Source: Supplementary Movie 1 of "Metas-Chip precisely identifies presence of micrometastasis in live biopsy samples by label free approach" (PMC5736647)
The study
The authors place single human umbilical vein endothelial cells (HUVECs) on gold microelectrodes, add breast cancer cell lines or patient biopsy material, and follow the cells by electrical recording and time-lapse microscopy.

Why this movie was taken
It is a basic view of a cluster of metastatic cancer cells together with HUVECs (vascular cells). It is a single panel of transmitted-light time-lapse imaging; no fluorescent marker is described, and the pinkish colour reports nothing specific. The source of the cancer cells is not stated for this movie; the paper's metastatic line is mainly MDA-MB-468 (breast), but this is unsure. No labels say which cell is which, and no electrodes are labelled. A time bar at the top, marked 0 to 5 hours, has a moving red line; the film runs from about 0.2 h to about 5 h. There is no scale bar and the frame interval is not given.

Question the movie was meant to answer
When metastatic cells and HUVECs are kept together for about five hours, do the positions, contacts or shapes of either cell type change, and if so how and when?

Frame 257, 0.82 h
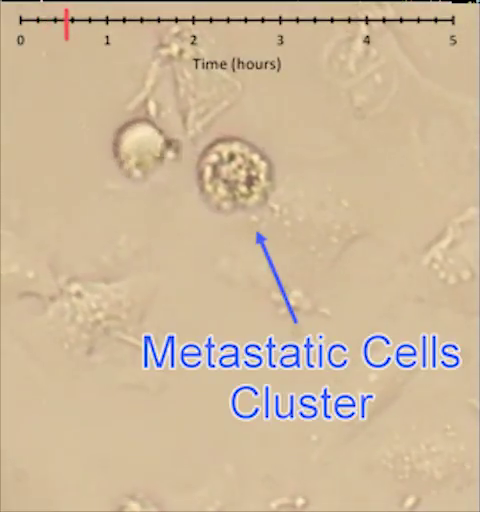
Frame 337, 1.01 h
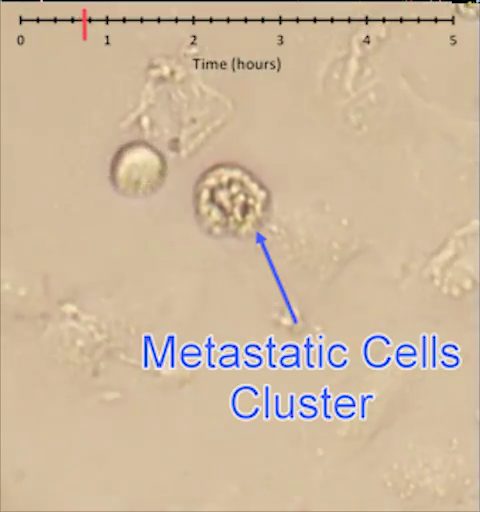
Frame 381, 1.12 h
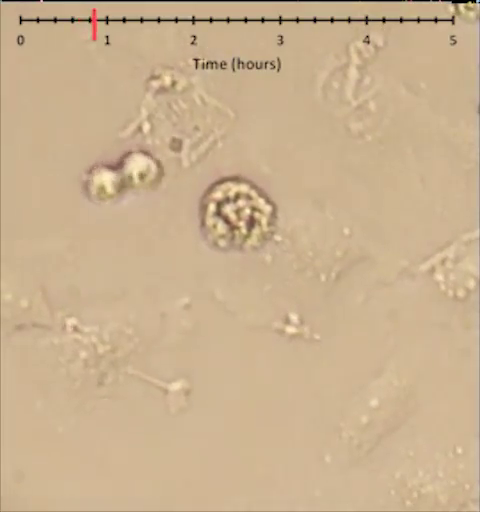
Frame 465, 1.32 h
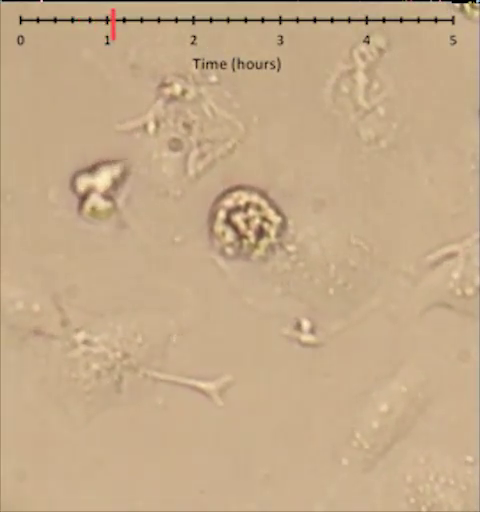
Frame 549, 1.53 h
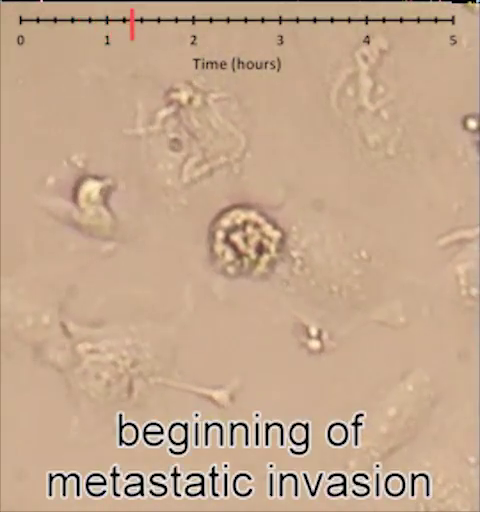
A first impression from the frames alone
The 'cluster' has room for only two or three rounded cells, and its lumps look too small to be cells. Seen: near frame 337 the labelled cluster is roughly 1.4 times as wide as the round cell that soon divides. Its internal lumps are several times smaller than that cell. Inference: if both bodies are near-spherical, the volume ratio is only about two and a half, so the lumps are probably vacuoles, blebs, granules or very small cells. The body could be one large or stressed cell, a doublet, or a cell dying before contact. This weakens the notes' reading of lumps as tightly adherent cells and affects how the HUVEC collapse is interpreted.

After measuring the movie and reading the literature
Labelled cancer "cluster" may be one grainy cell
In one film, the single body labelled as a cluster of cancer cells is a round ball 1.3 times as wide as a neighbouring dividing cell, with bright lumps too small to be cells; a similar-looking grainy ball is labelled one cell in the same paper's Figure 5, so the film alone does not show that it is a cluster.

The test that would settle this, nuclei counted in the body itself, cannot be run: the film has no stain. What follows concerns one body in one movie; none of four other movies opened has a second labelled cluster.

The measurements hold. The body labelled a metastatic cluster is 81-83 px wide in frames 257-465; the smooth neighbour that later divides is 61-65 px. The ratio is about 1.31 and the volume ratio about 2.3, with 25-30% error, since the daughters sum to only 0.75 of the mother. The lumps are about 7-8.5 px, seven to nine times narrower than the neighbour. Were they cells even 6 um wide, the neighbour would be about 44 um. They are not cells, though some may be optical highlights near video resolution.

'Room for only two or three cells' is not secured. The reference is mitotic, so the body equals four to six daughters. It may be a HUVEC: it is present before the body lands and its daughters spread like the flat cells nearby. Cancer cells under 10 um, as one caption says, could fit in larger number.

The strongest added evidence is in Fig. 5m,n of the paper. A round, lumpy, dark-rimmed body very like this one is labelled a single metastatic cell, about 16 um wide by my reading of the scale bar. That also sits badly with the under-10 um caption. It is one example compared by eye, with no nuclear count.

Shape helps less than I first thought. With the film's own rim fit, clumps of two to four simulated cells were as smooth in 3 of 270 cases, six cells in 9 of 90, ten in 12 of 90, fifteen in 44 of 90. A few-cell clump is unlikely; a tight cluster of many small cells is not excluded.

Before contact the lumps hold their places: 0.92 over nine minutes, 0.86 over nineteen, supported by a second registration. The blebbing HUVEC scores 0.44-0.68 within one to four minutes. After contact the body's own scores are mixed, 0.51-0.90, so I claim stability only before contact. Active blebs are unlikely then; granules, vacuoles and packed bodies are not separated.

I put one grainy cell at 55% and a tight cluster at 25%. What caused the HUVEC to collapse is untested. Large single cells needing nuclear evidence is known, so what is new is only a doubt about one label.

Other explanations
1. Tight cluster of many small cancer cells, as labelled (about 25%). For: authors used single and cluster preparations; Fig. 2 caption gives cells under 10 um; simulated tight clusters of 10-15 are often this smooth. The reference is a mitotic cell, possibly a HUVEC: 2.3 mother volumes is 4-6 daughter volumes, and about ten 10 um cells fit if the neighbour is an assumed 18 um. So 'room for only two or three' is not secured. Against: no cell-sized units seen; stained groups in Fig. 5 have irregular outlines with distinct nuclei; the Fig. 5m cancer cell is about 16 um, not under 10.
2. Doublet, triplet or four-cell clump, or cell-in-cell (about 8%). For: volume fits. Against: 3 of 270 simulated clumps as smooth; this does not test cell-in-cell, for which no inner crescent is seen.
3. Cell already dying before contact (about 10% as a separate case). For: coarse refractile texture, no spreading to 5 h. Against: stable pattern before contact, intact rim; no viability dye.
4. Lipid-laden cell, macrophage or debris (about 2-5%). Supplementary Fig. 2 names lipid cells and debris in biopsies; sample source here is unstated.
5. Focus or compression artefact: very unlikely for size, possible for fine lump detail; the neighbour in the same frames is smooth.

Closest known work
Nearest: PMC5736647 (source; opened in passages and figures). Same: Fig. 5m,n shows a similar grainy round body labelled a single cell. Differs: Movie 1's body is called a cluster and its size relative to a neighbour is not reported. What is left as new is only this measured doubt about one label.
PMC13218590 (opened in passages): large circulating cells (CAMLs, 25-350 um) classed as single cells by nuclear profile, stains and FISH; differs in being stained blood samples without HUVECs.
PMC8699456 (opened in passages): CTC clusters of 2-50 cells examined with DAPI and antibodies, the check missing here; colorectal cancer.
PMC10154395 (opened in passages): 184A1 diameter 18.9 um; no MDA-MB-468 value in the passages seen.
PMC5505699 and PMC7563411 (not opened, search summaries only): entosis, an alternative identity.

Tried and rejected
Segmentation of the neighbour merged debris; rim fit used instead. First simulation did not copy the film's blur and trimming; replaced by a check, which weakened the shape argument for 10-15 cells. First post-contact track drifted onto the HUVEC; the repeat with placed centres gave mixed values, some at the search limit, so no post-contact stability is claimed. HUVEC controls come from later frames than the pre-contact body, so focus and tracking could add to the difference. Movie 3 as reused footage: frames do not match. Micrometre values for Movie 1 are conditional; it has no scale bar. Reader's bleb explanation disfavoured before contact only.

